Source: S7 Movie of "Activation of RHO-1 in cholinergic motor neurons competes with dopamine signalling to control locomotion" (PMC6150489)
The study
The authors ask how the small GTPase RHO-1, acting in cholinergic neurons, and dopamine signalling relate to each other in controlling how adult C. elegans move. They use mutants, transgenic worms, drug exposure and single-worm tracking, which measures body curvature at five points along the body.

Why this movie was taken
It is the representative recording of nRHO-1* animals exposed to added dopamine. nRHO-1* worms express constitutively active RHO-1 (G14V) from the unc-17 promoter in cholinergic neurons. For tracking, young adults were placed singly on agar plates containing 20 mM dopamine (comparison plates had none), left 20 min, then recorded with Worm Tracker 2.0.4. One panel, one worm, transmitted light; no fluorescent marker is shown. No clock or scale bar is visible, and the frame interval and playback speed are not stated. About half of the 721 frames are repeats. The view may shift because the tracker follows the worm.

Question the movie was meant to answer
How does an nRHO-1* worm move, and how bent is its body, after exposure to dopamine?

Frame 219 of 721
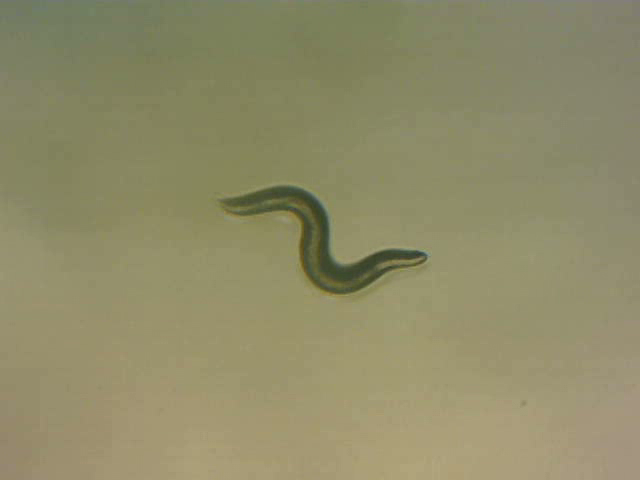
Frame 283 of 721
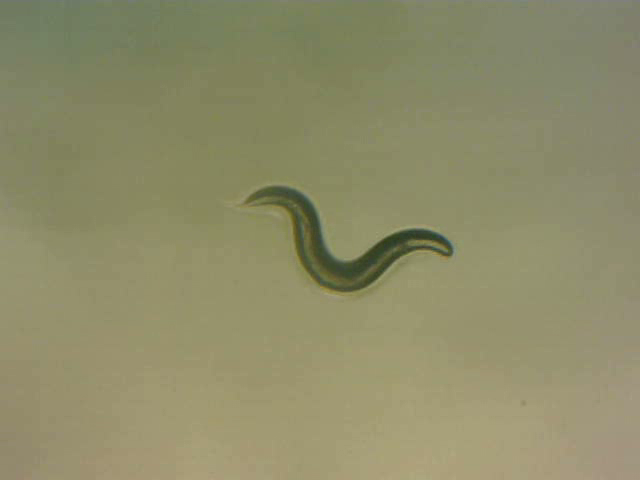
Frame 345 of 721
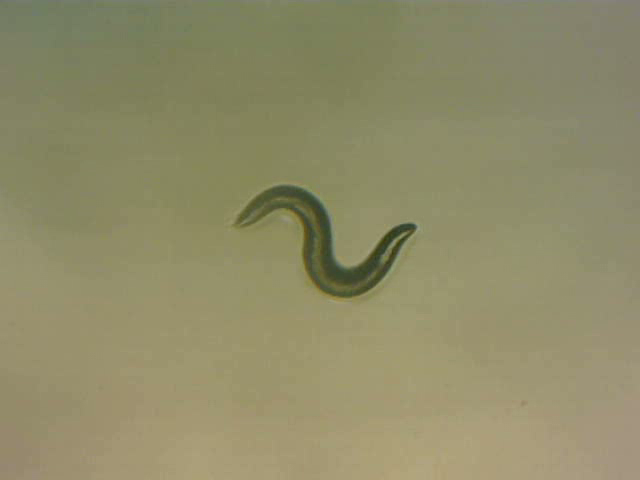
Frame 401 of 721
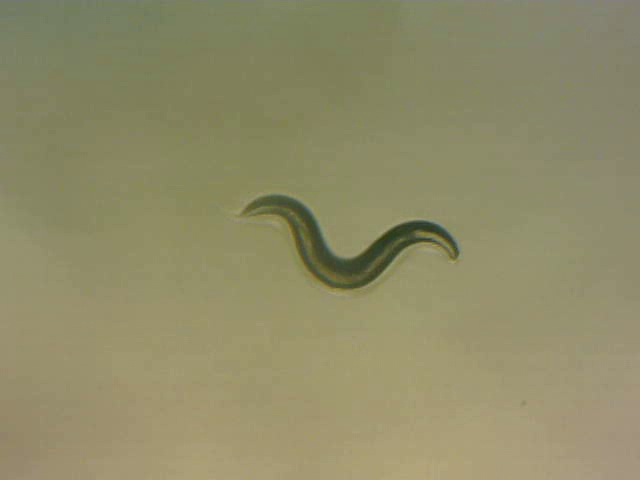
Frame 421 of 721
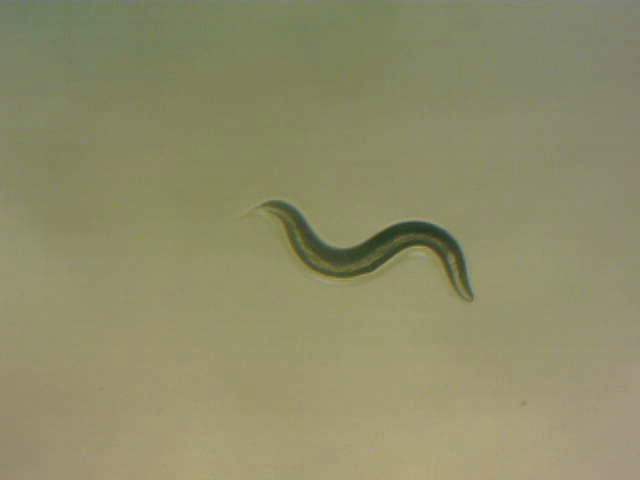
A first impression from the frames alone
Direction changes seem tied to one side of the head swing: reversals start with the head hooked one way, restarts with it hooked the other. All four reversals whose start is visible (about frames 185, 309, 529, 649) begin with the head hooked or bent to the same side of the body. All five restarts (about 105, 249, 377, 569, 705) begin with the head curled to the opposite side. The worm does not visibly roll, so this is probably the same anatomical side each time. The gate is not absolute: at 412 the head hooks to the 'reversal' side and the run continues. Other work shows that head-bending motor neurons interact with the reversal circuit, so command switching could be permitted at only one phase of head bending. A simpler reason is that each short reversal undoes about half a wave, which would lock the phase automatically. Four and five events in one worm are few.

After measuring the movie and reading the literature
Worm's head side matches its direction switches
In one recording a worm began all 4 visible reversals with its head bent one way and all 5 restarts with it bent the other, but so few events cannot separate a true head-position rule from the regular half-wave length of its back-and-forth moves.

What decides between explanations could not be run: dozens of reversals of varied length with dorsal and ventral marked, and a dopamine-free comparison. All that follows concerns nine events in one worm.

A dopamine-treated nRHO-1* worm shuttles back and forth through this movie. I fitted its midline in every kept frame and read direction from the movement of its body wave, which stage motion does not affect. The reader's description holds. All 4 reversals with a visible start (181, 309, 521, 643) begin with the head bent to one side, and all 5 restarts (101, 247, 375, 567, 701) with it bent to the other. At the tip or the neck alone, one restart each is slightly to the wrong side. No roll was seen, so this is probably one anatomical side, which I cannot name.

Does head posture permit the switch, or merely follow from it? All four complete reversals cover 0.36-0.55 wave cycle, and three of four forward runs 0.57-0.79. Moving half a cycle brings the opposite bend to the head, so regular half-cycle legs alternate sides without a gate. Shuffling the worm's own legs clustered reversal phase as tightly in 27% of orders; random legs of similar size did so in 11%. These tests have little power. The one longer run, 375-521, passed a full bend to the 'reversal' side without reversing, then ended on that side; it cuts both ways.

Simple backing along the same bends is not enough. In three of four reversals the head follows the retraced pattern (r about 0.97), but in one it does not (r = -0.78). Retracing predicts the correct head side at only one of four restarts, and two retreats measure well under half a wavelength. The head therefore seems to turn actively by the restart, unless the wave measure underestimates retreat. Published work links SMD head motor neurons to this moment (PMC7014571), but no neuron was imaged here, so that link is inference.

No other movie gives a clear repeat. Two worms coil and were not measured. In wild type, dat-1 and nRHO-1*;dat-1, two reversals each, many of them faint pauses, show mixed sides or no alternation.

The source paper uses this movie for body curvature; Fig 3c plots that alone, and I found no head-phase analysis in the text passages returned. My judgement: a real pattern, most likely a phase lock from regular short moves plus some active head turning (60%), with turning linked to the restart command as main cause at 22% and a one-sided gate at about 8%.

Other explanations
(1) Active head turning linked to the restart command, as known for SMD neurons; as the main cause, about 22%. For: at 4 of 4 restarts the head lies further to the restart side than retracing predicts; PMC7014571 reports SMD peaks at reverse-to-forward transitions. Against: no neural signal here, and it does not by itself fix one side. (2) One-sided gate on switching: about 8%. For: 9/9; the single run that broke the half-cycle pattern still ended on the 'reversal' side; circular shifts gave P=0.003 for the mean difference. Against: the sign-only form gave P=0.053; direction and head phase are coupled, so neither P value isolates a gate; uniform-phase tests gave P=0.096 and 0.085; leg shuffling is not significant; one bend to that side passed without reversal; none of the 3 measurable movies repeats it. (3) Chance side agreement with no lock at all: about 5%. (4) Place-locked cue: about 3%; the first two reversal points lie 0.09 body length apart, the others 0.28-0.45. (5) Artefact: about 2%; the wave measure ignores stage jumps, one duplicate pair was found among kept frames, and events are visible by eye.

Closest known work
PMC7014571 (Kaplan 2020, Neuron), opened by passages, its supplementary figures not seen. Same: head movements are tied to phases of the body-bend cycle; SMD calcium peaks at reverse-to-forward transitions; silencing SMD lengthens reversals and removes large post-reversal turns. Differs: head casts occur only in forward movement, post-reversal turns go to either side, and no one-sided rule for starting reversals appears in passages read. Left as new: only the case, 9 events in one dopamine-treated nRHO-1* worm. Not opened, abstracts only: PMC3614513 (escape reversal followed by a ventral turn); PMC10617738 and PMC11460506 (turning suppresses touch-evoked reversal). PMC8560089 was searched for reversal and dopamine without a match.

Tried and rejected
Circular shift of head curvature: P=0.003 (mean difference), 0.053 (all nine signs); not used as evidence for a gate because direction itself sets head phase. Uniform phases: P=0.096 (reversals), 0.085 (restarts). Pure retracing as a full account: rejected, right side at 1 of 4 restarts. Centroid velocity: rejected near stage jumps. Place-lock: not supported beyond the first two reversals. Head assignment in nRHO-1*;dat-1 was wrong in a check and corrected from trails on the agar. Checks printed nothing but left usable files for wild type and dat-1; wild type had at least one bad fit (minimum length 0.5 px).

